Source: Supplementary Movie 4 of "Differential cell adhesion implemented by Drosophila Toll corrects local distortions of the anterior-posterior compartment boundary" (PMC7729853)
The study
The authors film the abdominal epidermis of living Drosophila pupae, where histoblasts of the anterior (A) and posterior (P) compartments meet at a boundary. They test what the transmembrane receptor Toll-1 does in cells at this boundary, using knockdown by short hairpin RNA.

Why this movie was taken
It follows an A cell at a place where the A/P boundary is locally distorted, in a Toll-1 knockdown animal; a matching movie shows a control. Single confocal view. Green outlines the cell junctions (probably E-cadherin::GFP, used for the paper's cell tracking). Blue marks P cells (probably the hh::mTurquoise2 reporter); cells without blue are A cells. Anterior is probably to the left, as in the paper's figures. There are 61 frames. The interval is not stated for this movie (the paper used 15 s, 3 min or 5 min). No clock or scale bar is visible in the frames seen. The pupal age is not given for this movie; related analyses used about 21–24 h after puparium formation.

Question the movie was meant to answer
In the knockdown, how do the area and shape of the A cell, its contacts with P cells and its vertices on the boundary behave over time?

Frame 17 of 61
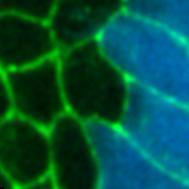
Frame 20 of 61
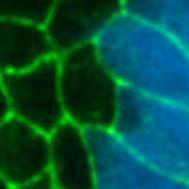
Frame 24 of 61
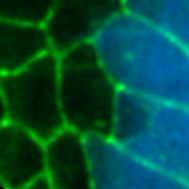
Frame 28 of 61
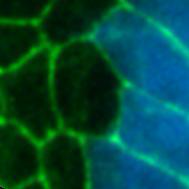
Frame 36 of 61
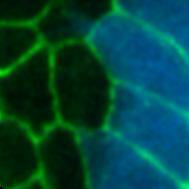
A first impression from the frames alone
A domain poor in both markers spans A–P contacts and seems to pass from one P neighbour to the next. Seen: the hh-poor patch in the middle P cell is large at 23-24, narrow at 25 and gone at 26, as an hh-poor area forms in the upper P cell across the P-P junction. Over the same frames the posterior A cell turns unusually dark, so the dark domain looks continuous across the intact heterotypic contact. Notes treat these as separate A-cell processes. Inference: it could be one moving structure, such as a single A-cell foot switching P neighbours, a nucleus or lateral bulge, a fluid pocket, or a haemocyte under the epithelium. Ordering relative to the large relaxation could show whether it exerts force or is displaced by it.

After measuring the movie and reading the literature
A dim patch beside one pulsing cell
In one Toll-1 knockdown movie, a dim patch inside a posterior cell beside a pulsing anterior cell grows during contraction and disappears within about two frames as that cell widens; it probably marks a hidden overlap of the two cells, not one object jumping between neighbours, but depth was never imaged.

No z-stack or A-cell marker is available, so depth, the heart of any explanation, is untested. What can be judged is where and when the P marker is missing.

The first reader saw a dim patch leave the middle posterior (P) cell and appear in the upper one, with a dark zone in the anterior (A) cell, and proposed one moving structure. The patch is real. After outlining cells and scaling blue to each P cell, it is absent at frames 9-11, reaches 1125 pixels at frame 24 and is almost gone at 26-27, with no step in whole-frame brightness. If the area trace is aligned with Supplementary Fig. 6g, that is about half a minute (inference).

The journey is not supported. The upper patch was already about 1100 pixels before the collapse and gained at only 1 of 3 collapses. The posterior A cell darkens as the patch goes, not while it is there. Missing green in the patch is mostly a display effect, because blue is shown with green in it.

What remains is a link with A-cell pulses. The patch shrinks as A apical area grows (r about -0.67), near zero at 3 of 4 area peaks and present at 4 of 5 low points. It fails at the small peak near frame 39 and the low stretch at 57-60. Only 2 of 6 A-P contacts in this movie behave so, and in the second the A cell is cut by the frame. Three show no link and one, at the edge, the opposite. In the control, the patch is absent and 0 of 7 contacts show a sizeable link; the reverse, blue inside the A outline rising with A area, holds in 2 of 7.

A tilted side wall between A and P cells, overlapping most when the A apex is contracted, is the best reading at about 45%. The patch is a plateau of partial blue with a stepped far edge, and the junction, not the patch edge, follows A area. Against it, the edge retreats about 19 pixels while the junction advances about 5 at frames 24-26, so the deep part must move too. A thinning or dipping P margin is nearly as good at about 30%.

The source paper, in the passages and figures viewed, treats contacts in two dimensions and does not mention the patch. Depth-dependent contacts, histoblast protrusions and pulse-linked vertices are known. This is a local, modest observation in one movie that a z-stack with an A-cell membrane marker would settle.

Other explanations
(1) P margin thinning or dipping out of the section at an apical groove, about 30%. For: only partial dimming; patch also tracks visible P area (r 0.49; that P cell is cropped). Against: plateau with stepped far edge. Cannot be excluded without z. (2) Marker-excluding P organelle (nucleus, vacuole), about 12%. For: rounded edge. Against: stays against the A contact, tracks A pulses. (3) One A-cell foot switching P neighbours, about 6%. For: upper patch peaks at frame 26; lag about 3 frames, r 0.57. Against: both coexist for many frames; swap at 1 of 3 collapses. (4) Haemocyte or fluid pocket, about 5%. Against: A dark zone and patch alternate rather than coincide. (5) Illumination, focus or compression alone, about 2%. Against: local scaling, flat whole-frame blue, and a patch confined to some contacts.

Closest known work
Nearest opened: PMC7729853 (source): same cell, area pulses and pulse-linked vertices; treats contacts as 2D. PMC6037471 (passages): vertex sliding with area oscillation in the germband; no cell-body marker; cites Sun et al. 2017 on basolateral protrusion with apical contraction, the nearest idea, which my search did not return and I have not read. PMC8570695 (passages): neighbours change along depth and over time in mouse lung; no pulses or compartment edge. PMC8335404 (passages): histoblasts make filopodia and lamellipodia; no A/P edge. PMC4656187 (passages): amnioserosa mechanics; nothing on side walls in the passages. PMC6063940 (abstract only). Left as new: a compartment-marker-poor patch that comes and goes with pulses at one A-P contact (perhaps two).

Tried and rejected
One domain continuous across the contact: A dark zone and patch alternate. Regular handover: 1 of 3. Extra green deficit: display colour. First patch table read with wrong cell names; redone in a check. Fixed body with sliding junction: insufficient. A rule for all A-P contacts: failed, 2 of 6 in the main movie and 0 of 7 in the control. Control mirror effect as repeat evidence: weakened, 2 of 7 contacts, may include blur, and not seen by the line-based offset. In the main movie blue inside the A outline shows no clear link for the filmed cell (r 0.17, 0.29, 0.37; shift tests 0.13, 0.074, 0.074).

